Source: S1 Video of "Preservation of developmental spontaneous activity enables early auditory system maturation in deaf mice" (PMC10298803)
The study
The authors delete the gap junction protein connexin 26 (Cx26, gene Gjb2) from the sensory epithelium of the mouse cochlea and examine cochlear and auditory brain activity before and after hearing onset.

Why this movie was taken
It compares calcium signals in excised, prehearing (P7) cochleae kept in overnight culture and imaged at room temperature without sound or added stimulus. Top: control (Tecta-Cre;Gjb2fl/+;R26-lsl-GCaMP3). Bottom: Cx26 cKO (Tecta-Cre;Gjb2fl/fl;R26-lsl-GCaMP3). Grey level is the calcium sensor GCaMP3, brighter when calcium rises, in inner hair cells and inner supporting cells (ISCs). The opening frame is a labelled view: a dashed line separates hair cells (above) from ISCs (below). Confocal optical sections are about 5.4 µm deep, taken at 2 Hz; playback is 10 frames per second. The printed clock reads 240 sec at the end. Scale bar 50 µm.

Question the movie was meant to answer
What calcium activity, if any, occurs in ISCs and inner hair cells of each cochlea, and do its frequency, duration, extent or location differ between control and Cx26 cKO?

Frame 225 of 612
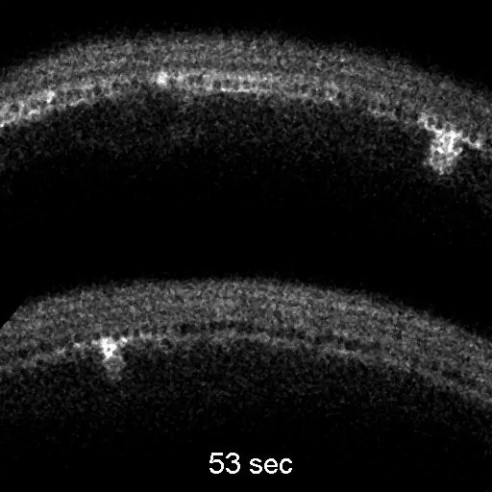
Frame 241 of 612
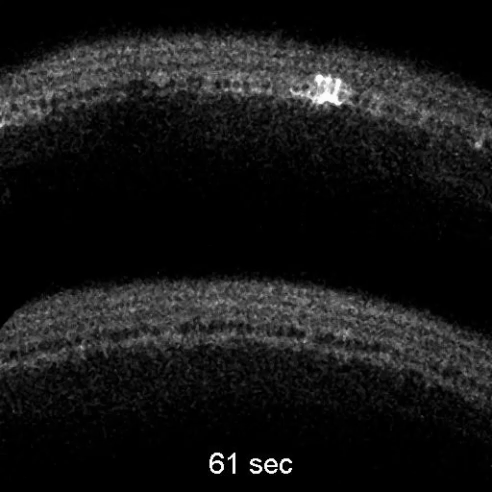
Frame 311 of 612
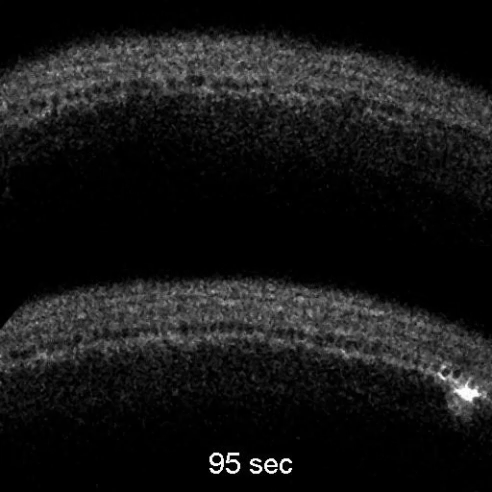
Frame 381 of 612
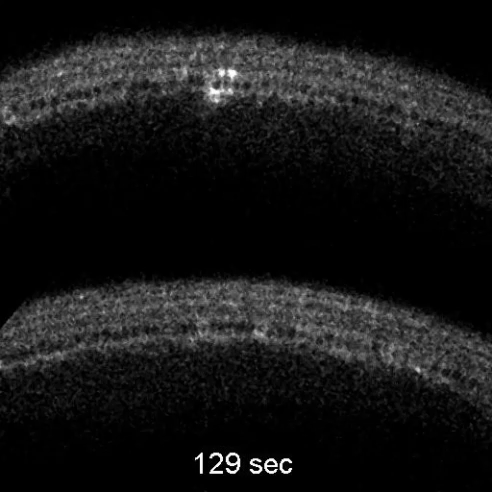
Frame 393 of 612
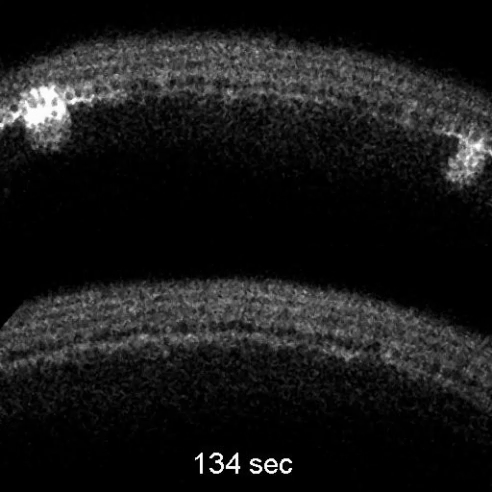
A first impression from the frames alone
ISCs fall below their resting signal for about 100 s after the largest event and fire strongly again only after most of it has recovered. Seen: from about 57 s the ISCs that took part are darker than before the event and than neighbouring ISCs, while hair cells beside them change little. The dark patch fills in slowly, and the next strong event in this stretch begins at 173 s. Smaller ISC or border sites elsewhere restart in 10-12 s. Inference: ISCs may carry a local memory of event size, through store depletion, calcium pumped below rest, or shrinkage, which would move later activity to other places along the row. One repeat cannot show that the dimming prevents firing.

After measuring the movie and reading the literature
Cochlear support cells dim after large calcium events
After 14 of 16 large spontaneous calcium events in two cochleae, the supporting cells that took part glowed more than 10% below their earlier level, for one to two minutes after the largest, but the movie does not show that dim cells are prevented from firing again.

Inner supporting cells (ISCs) of the prehearing cochlea release ATP, raise calcium, lose salt and water, and shrink. First, the limits: no test here can say whether the dimming is calcium, volume or pH, because that needs an inert fluorophore or TMEM16A loss; and the claim that dimming holds off firing did not survive event-level counting.

The dimming itself is real. In the half of the patch with a clean baseline, ISC signal after the largest control event fell to about half of rest (0.46-0.54) at 62-70 s, reaching 0.79 at 125-134 s and 0.9 at 150-170 s. Outer hair cell rows stayed at 0.98-1.01. The inner hair cell row dimmed 14-19%, mixed with phalangeal cytoplasm. Drift was at most 0.1 px.

It is not a single case. Judged against each event's own earlier level, 14 of 16 large events left a drop of more than 10% (7 of 9 control, 7 of 7 Cx26 knockout), against 2 of 17 mid-sized and 0 of 12 small ones, and 0 of 45 in outer hair cell rows. Two large control events did not (+0.01, -0.08). Size and drop correlate in each cochlea (rho -0.69 and -0.64). There is one cochlea per genotype.

The cause is open. Known crenation leads narrowly: it accompanies ISC activity here, and earlier work found a potassium change after crenation that takes minutes to reverse (PMC7015667). But I saw no displacement above 0.25 px in the patch, and cell texture mostly matched simple dimming with noise. Calcium below rest is nearly as likely. The display offset is unknown, so the true fractional fall is uncertain.

ISCs did not wait for recovery in every case. One event began at about 117 s on the dim patch's edge, and a knockout site refired about 24 s after a large event while dim. The longest silent gap per control column has a median of 120 s, the same as in the patch, so that wait is ordinary. Pixel tests in control favour fewer onsets in dim tissue (2.7% v 20.5%), and undershoot correlates with the wait (n 15); but by event it is 2 of 24 against about 5 expected, and in the knockout 2 of 25 against about 2.

The paper neither reports nor plots the dimming in the text and figures I read; its baseline and upward threshold would not score it. I found no printed report in the papers searched. What is left as new is the size-graded GCaMP3 fall, an addition to a known shrinkage cycle or calcium recovery.

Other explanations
1. Cytosolic calcium truly below rest (pump overshoot, depleted stores, less entry), about 40%. For: uniform dimming without displacement, confined to cells that fired, graded with size; ISC events need store release (PMC7015667). Against: size of the fall against GCaMP3's low resting signal. Calcium, volume and pH are not separated by any test available.

2. Whole-field optical artefact (focus, drift, bleaching), about 5%. Against: drift at most 0.1 px; OHC rows drop >10% in 0 of 45 events; recovery. Event-dependent photoswitching is not excluded.

3. Codec or baseline artefact, about 5%. For: the left edge was active at 8-40 s, raising its baseline. Against: the clean right half still falls to 0.46-0.54, and own-baseline tests repeat. Across all control events the median post level (-0.04) only just leaves the random-time range (-0.038 to 0.032), because the effect is in large events. Causes 1-3 and the leading one leave about 5% for others.

Separate question, dimming lowers the chance of firing: about 15%, needs a stimulus test that cannot be run here.
For: control onset pixels in dim tissue 2.7% v 20.5% in the shifted null, excluding the patch 1.5% v 13.4% exposure, null p 0.03 at one threshold, 0.07 and 0.16 at two deeper ones; undershoot v wait rho -0.67, p 0.006, n 15, 11 censored.
Against: counted as whole events, 2 of 24 control events began in dim tissue, about 5 expected from 21.8% exposure (binomial p about 0.08), and 2 of 25 in cKO, about 2 expected from 7.3%. cKO undershoot v wait rho 0.08. A cKO site at x 364-379 refired about 24 s after its 193 s event while dim. The longest silent gap per control column has a median of 120 s, the same as in the patch; 48% of columns elsewhere have a gap of at least 118 s. The wait is ordinary.

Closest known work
Nearest: PMC7015667 (opened by keyword). Same: ISCs, P2RY1- and store-driven calcium events, TMEM16A-dependent crenation, and a slow after-phase (extracellular K+ below its start for minutes). Differs: shown with K+ tail currents and transmitted light after puffs; no GCaMP fall below rest or next-event timing in the passages read. Left as new: the size-graded GCaMP3 fall after spontaneous events, also without Cx26.

PMC8871368 (opened): TMEM16A needed for spontaneous ISC volume change and growth of calcium waves; no undershoot passage returned.
PMC4156998 review (opened): 93% of optical shrinkage changes correlate with inward currents.
PMC11695946, PMC13237392, PMC13402436, PMC6077211, PMC6312409, PMC8455828 (opened by keyword): no passage on a post-event ISC fall below rest. Their figures were not viewed. The 2007 and 2015 primary shrinkage papers did not come up in the search and were not read.

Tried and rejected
Exponential recovery fit: unconstrained (tau 147 +/- 65 s, plateau 1.30 +/- 0.25). First cKO border fit was wrong; later results use the refitted border. Displacement and texture tests for shrinkage: mostly null. Undershoot v waiting time in cKO: null. Local refractoriness: positive by pixel in control, weaker outside the patch, not significant by event (about 0.08), absent in cKO. Mid and small events: mostly no drop >10% (2 of 29). Peak brightness is clipped in the largest event, so event area was used.

